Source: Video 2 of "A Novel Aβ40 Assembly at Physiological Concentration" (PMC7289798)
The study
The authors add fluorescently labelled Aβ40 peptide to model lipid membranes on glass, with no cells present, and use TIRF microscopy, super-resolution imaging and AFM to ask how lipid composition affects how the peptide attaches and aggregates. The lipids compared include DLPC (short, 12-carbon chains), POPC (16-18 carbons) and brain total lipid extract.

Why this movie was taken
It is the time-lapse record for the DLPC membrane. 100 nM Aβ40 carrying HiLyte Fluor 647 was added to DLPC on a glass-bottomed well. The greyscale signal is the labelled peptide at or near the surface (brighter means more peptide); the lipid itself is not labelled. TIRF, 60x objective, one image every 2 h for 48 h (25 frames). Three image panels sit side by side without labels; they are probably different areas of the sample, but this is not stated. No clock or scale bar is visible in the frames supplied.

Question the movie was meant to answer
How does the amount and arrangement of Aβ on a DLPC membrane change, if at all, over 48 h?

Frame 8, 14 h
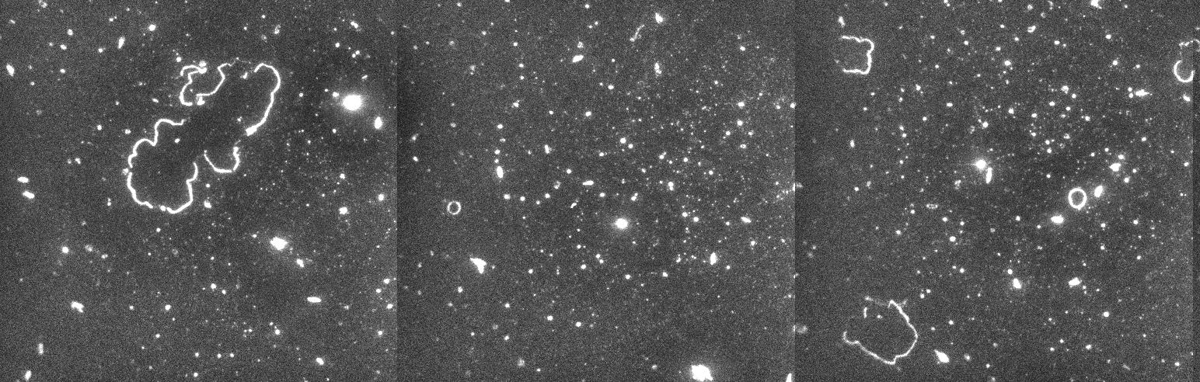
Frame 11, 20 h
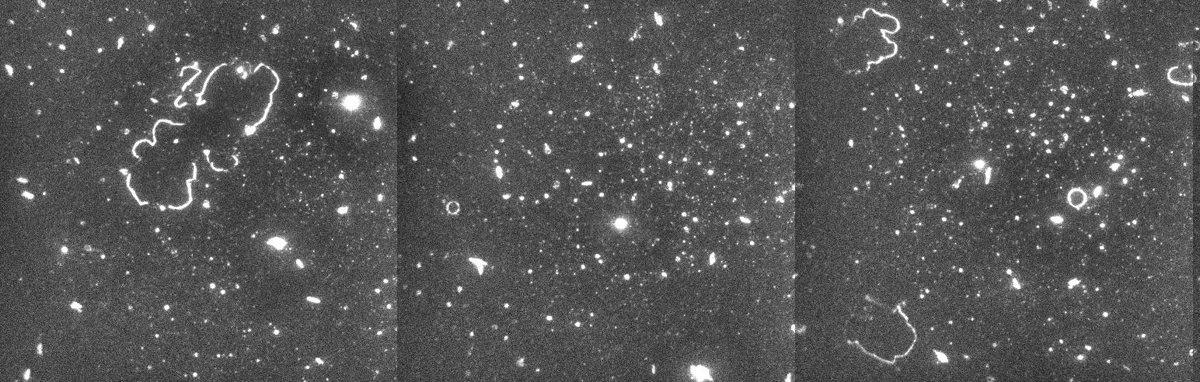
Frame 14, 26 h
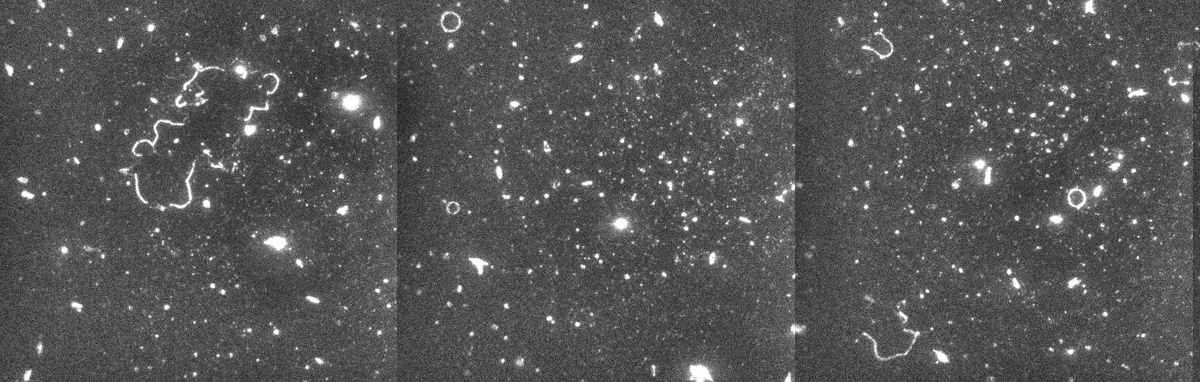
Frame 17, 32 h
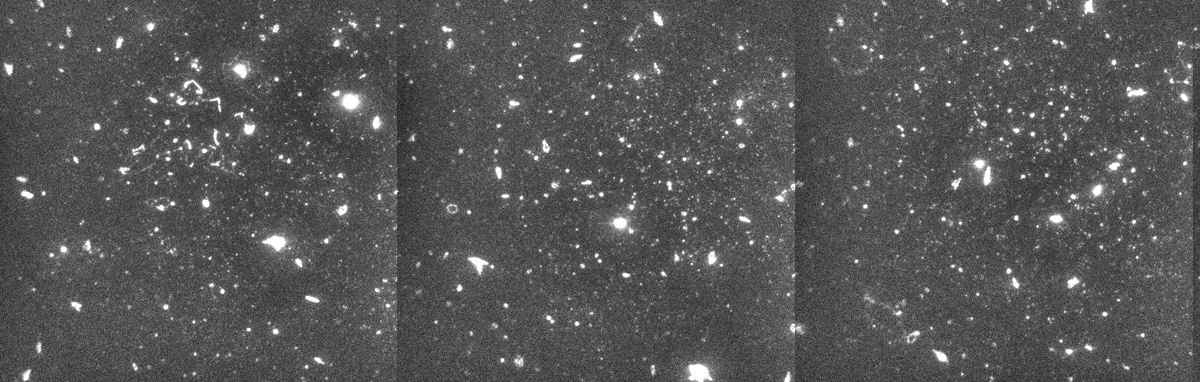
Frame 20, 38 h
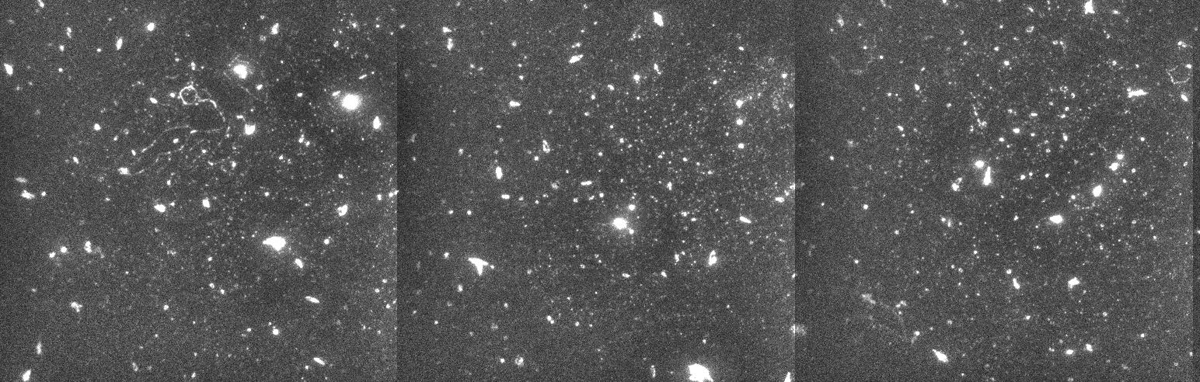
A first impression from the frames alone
Loops of very different age and size switch from opening or resting to closing within one shared window, several hours before the puncta surge. Seen: the small ring in the second area barely changes for about 28 h, and the third area's stable ring for about 24 h. Loops that started at 2, 12 and 22 h were still open at 24 h. Between about 22 and 34 h the bracket shortens, the large loop breaks inward, the lobed loop shrinks to a point and all three closed rings collapse to spots. Established: a free hole in a fluid bilayer closes or opens according to line tension against membrane tension, so a micrometre-sized hole resting for a day needs pinning or a balance of tensions. Inference: near-synchronous closure across areas suggests a global change, such as membrane tension, lipid supply, edge stabilisation by Aβ, osmolarity or temperature. The same change could later permit the broad deposition from 40 h.

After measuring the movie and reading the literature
Peptide-edged loops mostly shrink within one window
On one glass-supported lipid membrane, five of six measurable loops outlined by labelled amyloid peptide began to shrink between about 22 and 30 hours although they differed in age and size, but one began much earlier and the cause is untested.

The causal claim cannot be tested here: the lipid is unlabelled, the environment was not logged, and no other DLPC movie passes 24 h. What can be tested is the timing, and it is partly as described.

Labelled Aβ draws bright loops on the membrane. Of six measurable loops, five begin net shrinkage between 20-22 h and 28-30 h. The three closed rings are the cleanest. One in area 2 holds near 100 px2 from 8 to 24 h and falls to 81 at 30 h. One in area 3 creeps up to 217 by 20 h and falls to 173 at 30 h. A ring born at 22 h peaks at 24 h and is a spot by 30 h. The bracket retracts from 20-22 h and the large loop from 28-30 h.

The sixth speaks against a shared switch: the lobed loop peaks at 10 h and eases for half a day before its main collapse. The bracket also shrinks while a new ring grows. The seventh loop is clipped. Last-visible times cluster at 28-38 h (p about 0.001-0.008, a check and a hand count), but they were scored by eye, rest largely on two late-born loops, and come from one well.

Focus, drift and bleaching do not explain the moving edges. Brightness is unreliable because mean grey is almost constant. Remnants of the large loop last to about 38 h, when puncta begin to rise, so closing does not precede the surge by hours in every loop.

Ground crossed by a retracting edge is later bright, and other parts of the loops dark. I drew these regions after seeing the result, and one outside reference, beside the lobed loop, does not match, so this is a description rather than a test. Hole or raised patch stays open: AFM in the paper favours patches, while lobed growth resembles floral bilayer rupture (PMC5102442).

A slow well-wide change with local pinning is the best single reading (45%); chance clustering is close behind (30%). In S3 a ring collapses alone and then rests, showing that local closures happen.

The paper states growth and shrinkage, and Fig. 2g plots seven structures, most declining between 26 and 38 h. The window is therefore already in print though not discussed. What remains new is ring area, the count, and the swept-ground contrast: a modest lead needing lipid dye, logged temperature and repeats.

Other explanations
1. Independent closures that happen to cluster, about 30%. For: early lobed loop, coexisting growth and shrinkage, lone collapse in S3. Against: p about 0.001-0.008, but eye-scored, non-independent and sensitive to a common end.
2. Evaporation, salt or temperature change. This is one form of the shared driver, not separate from it. The x drift reverses late, nothing jumps at 24-26 h, and no climate control is mentioned in the Methods passages read.
3. Loss of Aβ from edges raises line tension, about 20%. For: the area 2 lower ring dims from about 237 to 174 before and as it shrinks. Against: rings with ridge brightness of about 174, 206 and 237 at 28 h shrink together. Saturation and rescaling keep this open.
4. About 5% other. Bleaching, focus or drift do not explain the geometry before 36 h.
Separate question, hole or raised patch: undecided. The paper says patch, and its AFM shows raised patches with Aβ rims, but only 0.3-0.6 um wide. Lobed expansion from a point resembles floral rupture of an upper bilayer.

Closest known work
Nearest, opened: PMC7289798 (source). Same loops, growth and shrinkage plotted. Left as new: enclosed areas of the closed rings, a count of how many turn together, and the swept/unswept contrast at 48 h.
- PMC5102442 (opened, selected passages): floral and fractal ruptures of the upper of two supported bilayers under tension, with pinning. Same: lobed, apparently pinned openings. Differs: no Aβ; no shared closing in the passages read.
- PMC12735085 (opened, selected passages): Pep-1 collects at patch and hole rims and is argued to lower line tension. Differs: AFM, another peptide, no collective closing in the passages read.
- PMC6458407 (not opened, abstract): simulated holes grow or shrink about a critical radius.
- PMC8219408 (not opened, abstract): peptide-driven fractal ruptures of the upper leaflet.

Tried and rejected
- Threshold-and-fill ring areas: one box missed the area 3 ring and dim loops broke; replaced by ray-cast radii.
- Radial-profile fit: collapsed onto the rim, giving zero radius for the lower ring of area 2; discarded.
- Skeleton length: contaminated by puncta; not used for timing.
- Convex hull: fails while ridges are thick and early in the large loop; used only from 8 h and with the pictures.
- Drift measured twice, by phase correlation and by 48 spots, with matching size and trend.
- A brightness threshold as the trigger: not supported, not excluded.
- Six literature searches gave no report of collective closing of peptide-edged loops; they cover open PubMed Central titles and abstracts only.

